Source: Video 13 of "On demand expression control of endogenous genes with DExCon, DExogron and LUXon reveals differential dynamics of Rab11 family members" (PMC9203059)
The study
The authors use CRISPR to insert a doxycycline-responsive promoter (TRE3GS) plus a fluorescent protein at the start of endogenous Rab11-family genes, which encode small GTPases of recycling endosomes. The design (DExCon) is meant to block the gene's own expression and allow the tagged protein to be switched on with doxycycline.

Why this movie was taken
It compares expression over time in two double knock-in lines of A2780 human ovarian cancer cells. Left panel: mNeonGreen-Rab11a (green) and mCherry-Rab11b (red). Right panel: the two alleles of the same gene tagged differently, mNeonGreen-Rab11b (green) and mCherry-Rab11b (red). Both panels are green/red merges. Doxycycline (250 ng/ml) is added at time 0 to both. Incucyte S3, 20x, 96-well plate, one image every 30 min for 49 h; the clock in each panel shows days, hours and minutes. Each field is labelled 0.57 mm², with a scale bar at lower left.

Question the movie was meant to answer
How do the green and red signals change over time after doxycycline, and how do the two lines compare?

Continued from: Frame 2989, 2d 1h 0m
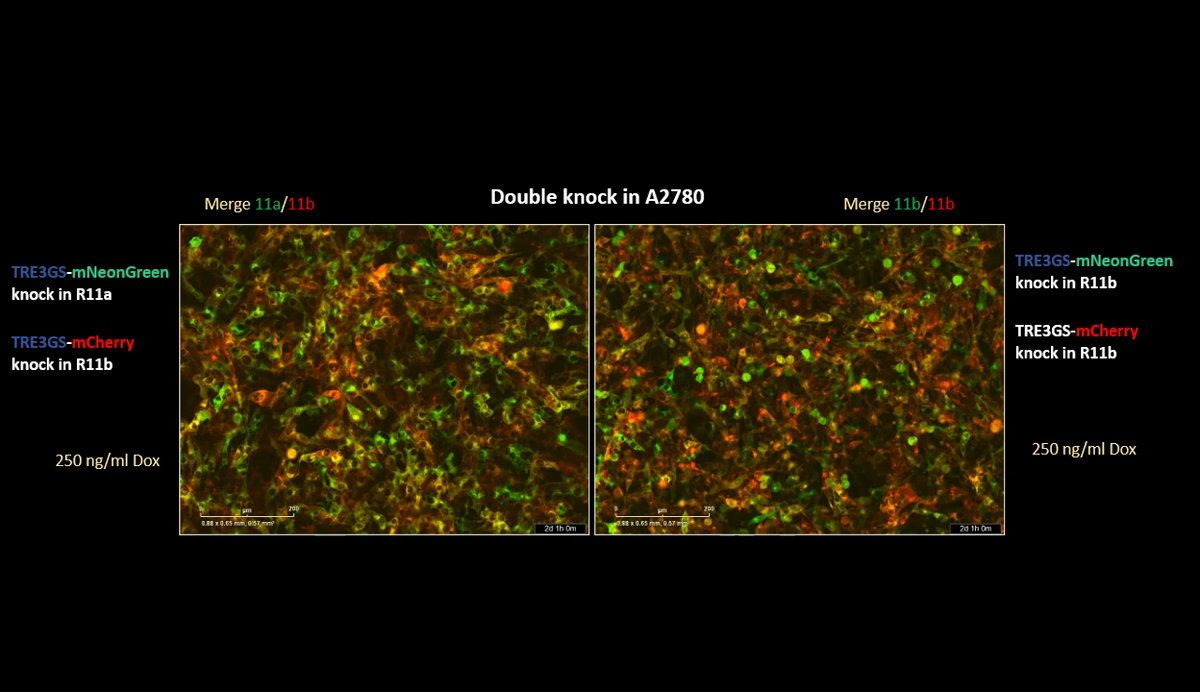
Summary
Doxycycline lets a transactivator drive TRE3GS at the endogenous Rab11 loci, so tagged Rab11 builds up over hours. Both lines are essentially dark at 0 h and stay so for about 2 h. mNeonGreen-Rab11a appears from about 2.5-3 h and climbs steeply to 5.5 h; mNeonGreen-Rab11b starts about an hour later and climbs to about 8 h. mCherry-Rab11b becomes visible from about 7-10 h, later and weaker in the Rab11b/Rab11b line. The mix of tags then shifts toward mCherry until about 20 h in Rab11a/Rab11b and about 30 h in Rab11b/Rab11b, with no clear trend afterwards. Each rise ends abruptly with the brightest cells pinned at the same value, as automatic display scaling would produce, so the plateaus are not evidence that synthesis balances turnover and dilution.

Neighbouring cells differ in tag ratio throughout. Spread cells show dark nuclei and sometimes a juxtanuclear focus, consistent with recycling endosomes. Cells of every ratio class round, apparently divide and pass the ratio to paired daughters, which can stay round for 2-4 h before respreading. Both populations are visibly crowded by 49 h.

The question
The movie answers this partly. Both tags switch on in both lines, mNeonGreen first and mCherry hours later (0 h against 3-6 h and 7.5-12.5 h). This order holds when both tags mark Rab11b, so a paralogue difference is not required. mCherry's dimness probably contributes; its slower maturation (about 52 against 12 min half-time in yeast [PMC8938947]) is too short to explain the lag alone. The lines differ mainly in pace. mNeonGreen-Rab11a rises before mNeonGreen-Rab11b, and the brightest mCherry-Rab11b cells reach the top of the display at about 15 h in Rab11a/Rab11b against about 25 h in Rab11b/Rab11b. At 18-21 h Rab11a/Rab11b already carries many double-positive cells, while Rab11b/Rab11b is still mNeonGreen-dominated; by about 30 h the two look similarly mixed. In other movies of this study, uninduced wells of related lines stay dark for 49 h, and a line with only an mCherry-tagged Rab11b allele also lights up only after about 7-8 h. Without separate channels or a fixed intensity scale, this movie cannot give protein amounts, true plateaus or proof that untagged Rab11 is absent.

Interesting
1. Two alleles of one gene give different ratios in neighbouring cells, and daughters match. This suggests heritable differences in allele output, or cells lacking one functional allele. The mosaic is clear, its cause is not. Sort extreme cells, genotype them, then re-induce after doxycycline washout: a ratio that returns is heritable, one that re-randomises is not.

2. The same mCherry-Rab11b fusion rises more slowly in the Rab11b/Rab11b line. Maturation cannot explain this, and display scaling is unlikely to, since the lag appears before mCherry reaches the top of the range. Transactivator level or working-allele frequency could. I am fairly confident of the difference, not its cause. Compare several clones by flow cytometry, allele-specific RT-qPCR and rtTA blots.

3. Some cells hold several dark compartments or stay rounded for hours, and one double-positive sphere became lobed and then flattened as a single outline with several dark compartments, suggesting failed cytokinesis. Rab11 and its effector FIP3 support abscission in other cells [PMC3310825], but here a link is speculative, since A2780 cells may do this anyway. Image a DNA and membrane marker with and without doxycycline, including parental cells, and score binucleation and mitotic duration.

